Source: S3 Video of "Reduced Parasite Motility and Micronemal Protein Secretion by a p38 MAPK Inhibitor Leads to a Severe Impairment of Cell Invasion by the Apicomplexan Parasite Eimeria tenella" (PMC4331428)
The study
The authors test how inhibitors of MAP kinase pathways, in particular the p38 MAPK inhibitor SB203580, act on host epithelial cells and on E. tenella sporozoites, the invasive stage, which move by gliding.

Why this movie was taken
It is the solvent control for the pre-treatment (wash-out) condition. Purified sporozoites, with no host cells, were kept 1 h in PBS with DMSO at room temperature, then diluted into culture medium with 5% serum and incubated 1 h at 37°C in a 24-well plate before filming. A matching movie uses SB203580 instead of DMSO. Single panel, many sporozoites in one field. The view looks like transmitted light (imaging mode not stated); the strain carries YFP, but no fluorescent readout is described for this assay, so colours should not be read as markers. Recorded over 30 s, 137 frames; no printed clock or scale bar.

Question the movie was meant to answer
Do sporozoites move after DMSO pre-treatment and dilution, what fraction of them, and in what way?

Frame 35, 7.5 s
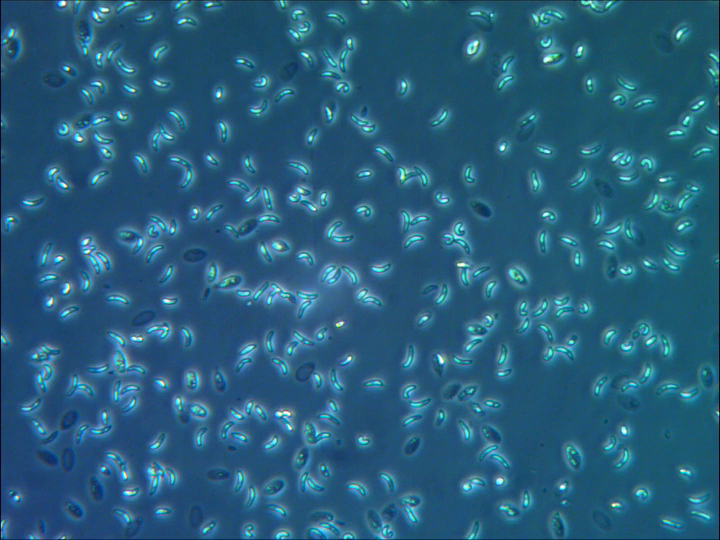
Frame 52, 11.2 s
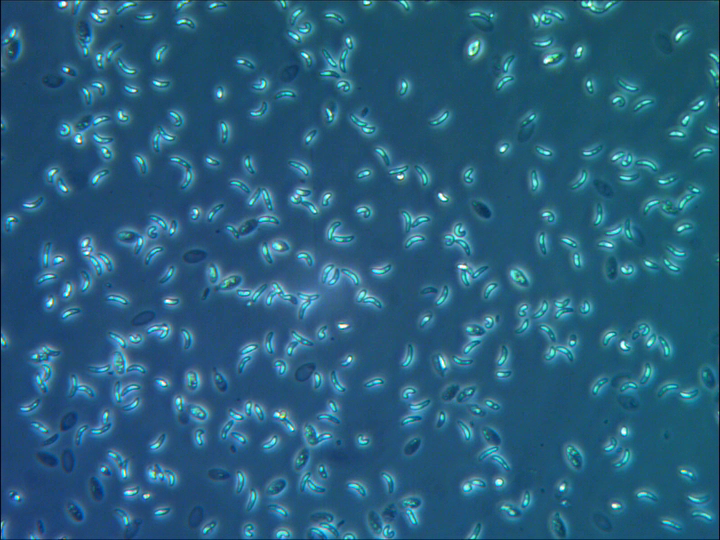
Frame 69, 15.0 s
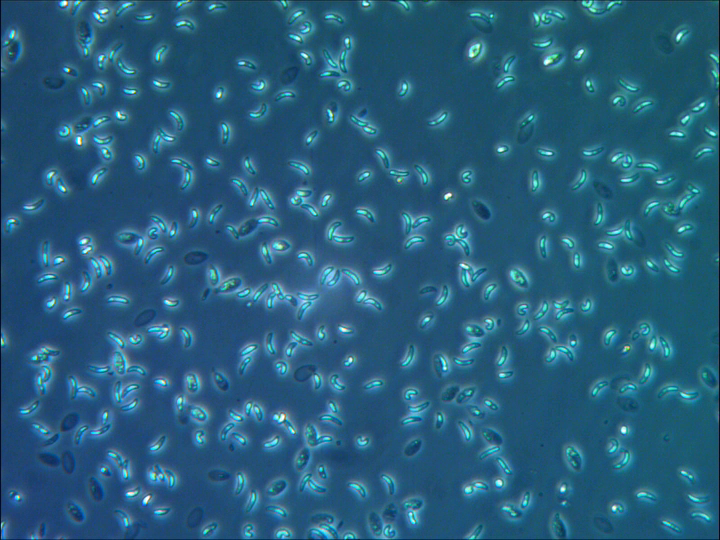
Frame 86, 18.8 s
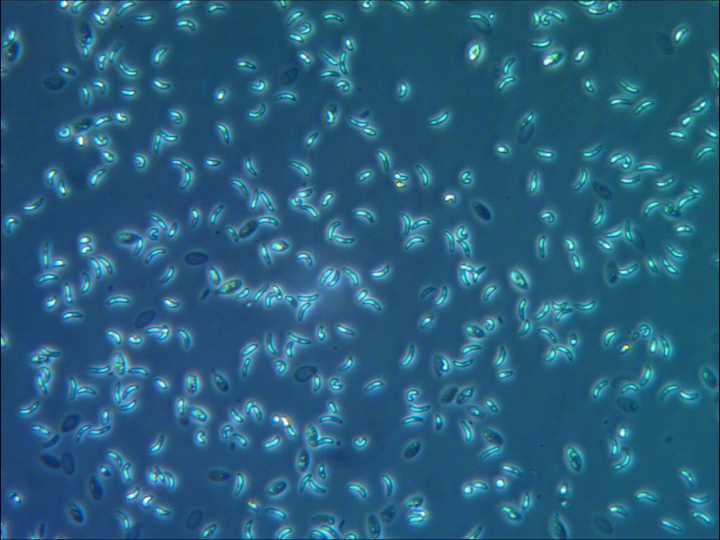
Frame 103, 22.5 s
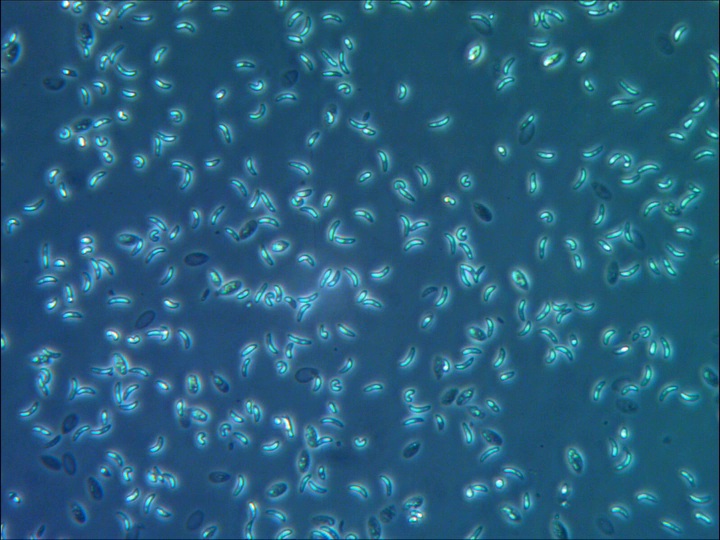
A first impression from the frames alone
Complete curl-hold-open cycles share a similar hold time of roughly 15 to 18 s in three separate cells. Seen: the cell by the granular oval is curled by about 5.1 s and open by 21.4 s. The lower-right cell is hooked by about 7.5 s and open by 23.8 s. The cell left of the shell is coiled by about 11 s and open by 27.4 s. They start at different times, yet each hold lasts about 15 to 18 s given the sheet sampling. The summary says only that curls last 'for seconds'. Inference: the curled form may be a latched state with a characteristic lifetime, such as sustained motor tension under a calcium or energy-dependent timer, rather than random twitching. Two cautions apply. A cluster cell right of centre stays hooked from the start until about 26 s, and an upper-right cell holds its hook for about 20 s, so the time is not fixed. A 30 s movie also under-samples long holds, and three cycles are few.

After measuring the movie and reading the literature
Parasites curl slowly but often open abruptly
Some Eimeria sporozoites lying on a dish curl up over seconds, stay hooked for anything from about 2 to 19 seconds, and then mostly reopen abruptly (18 of 24 measured openings took no more than about 0.4 s), so the proposed fixed hold time of 15 to 18 s is not supported.

Eimeria sporozoites in this DMSO wash-out control do more than glide. Many stay in place, bend into a hook, hold it and reopen. The first reader picked three such cells and proposed a shared hold of 15 to 18 s, as if a latch with a timer were at work.

The decisive tests of mechanism are missing: nothing here measures force, adhesion or calcium, and the clip is too short for a hold-time distribution.

The three cycles are real. Frame strips and frame-by-frame similarity show no reopening during the holds, which last about 15.5, 16.8 and 18.9 s. The cell by a granular oval was matched by inference.

The shared time does not hold up. Only 2 of 14 complete cycles fall between 15 and 18 s; the range is 2.2 to 18.9 s. One cell holds about 2 s, then about 8 s. A censored fit prefers a non-exponential form, but cells were picked mostly from snapshots 11 s apart, which favours long holds, so neither a timer nor a memoryless process is shown.

A different pattern is clearer. Curling took seconds in all 14 cells measured, whereas 18 of 24 releases had at most one frame in mid-transition, about 0.4 s or less. The largest single-frame change was a median 0.60 at release against 0.13 in curling, without overlap. Three things weaken this. The templates were spaced differently for the two, which exaggerates the contrast. The looser measure of a check gave a fast fall in only 11 of 25 releases, because several cells loosened before opening. The events were hand-chosen, and one of the three named cells was not among the releases. The strips still show abrupt openings by eye.

The leading explanation, inferred, is load and slip: the motor bends a cell held to the dish, an adhesion gives way, and the body springs back. An internal switch or plain flexing remains open.

Snap openings also appear in the other DMSO movie and with SB203580; the washed-out clip has about one. The two DMSO movies themselves differ, so no drug effect is claimed.

In the passages and figures opened, the paper counts motile cells and does not mention curls or holds. The nearest opened work describes waving and patch gliding in malaria sporozoites. What is left as new is the timing of curl and opening in Eimeria, probably a new case of a known kind. Longer, faster filming with an adhesion or calcium marker would separate slip from switch.

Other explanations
1. Latched state with a 15-18 s lifetime (first reader; about 5%). Against: 2 of 14 complete holds; range 2-19 s; about 2 s and 8 s in one cell. For: a censored Weibull fit gives shape 2.4 (bootstrap 1.5-4.1) and beats an exponential (LR 10.3), so a memoryless process is not shown either. Cells were mostly picked from snapshots 11 s apart, which favours long holds and raises that shape; the correction was not run. The distribution is undecided.
2. Internal switch such as a calcium pulse ending contraction (about 25%). Fits slow-on/fast-off and also the slow loosening before release; not measured.
3. Ordinary flexing or waving of a cell attached at one end, without stored tension (about 15%). Fits the cells that open gradually.
4. Tilt or rotation of a rigid crescent (about 4%). Explains some bright compact cells, e.g. (628,345); not the in-focus hooks whose ends visibly part.
5. Codec or drift artefact (about 1%): events are unsynchronised.

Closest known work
Nearest opened: PMC8557484 (passages): Plasmodium sporozoites glide, patch-glide over one adhesion point, or wave while attached at one end. Same: anchored motion without progress, dependent on adhesion. Left as new: in E. tenella, curling over seconds with abrupt opening, with timings.
PMC12884444 (passages): Plasmodium sporozoite traction forces, largest at the rear; waving. No curl/open cycle in the passages read.
PMC11631758 (passages): actin-flow model of gliding modes including pendulum; cites Munter 2009 (adhesion turnover) and Pavlou 2020 (traction, spring and torque forces), close by title but not opened.
PMC3323635 (passages): Babesia gliding; notes that Eimeria sporozoite locomotion was filmed in 1962 and cites a stick-and-slip paper (neither opened). Older Eimeria work may already describe this flexing.

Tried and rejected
Segmentation with shape elongation failed (halos fill hooks, neighbours merge) and was dropped. The fall times of a check are less favourable than the one-frame steps of; both are reported. Weibull fit not used as evidence for or against a timer because of biased selection. Drug comparison rejected: one field each, unblinded, S2 only partly viewed, and the two DMSO movies differ. Not run: matched template spacing, correction for length bias, blinded counting, hold times in other movies. Searches 21-23, 27-29, 32, 33, 38 returned no Eimeria curl/hold/snap description.

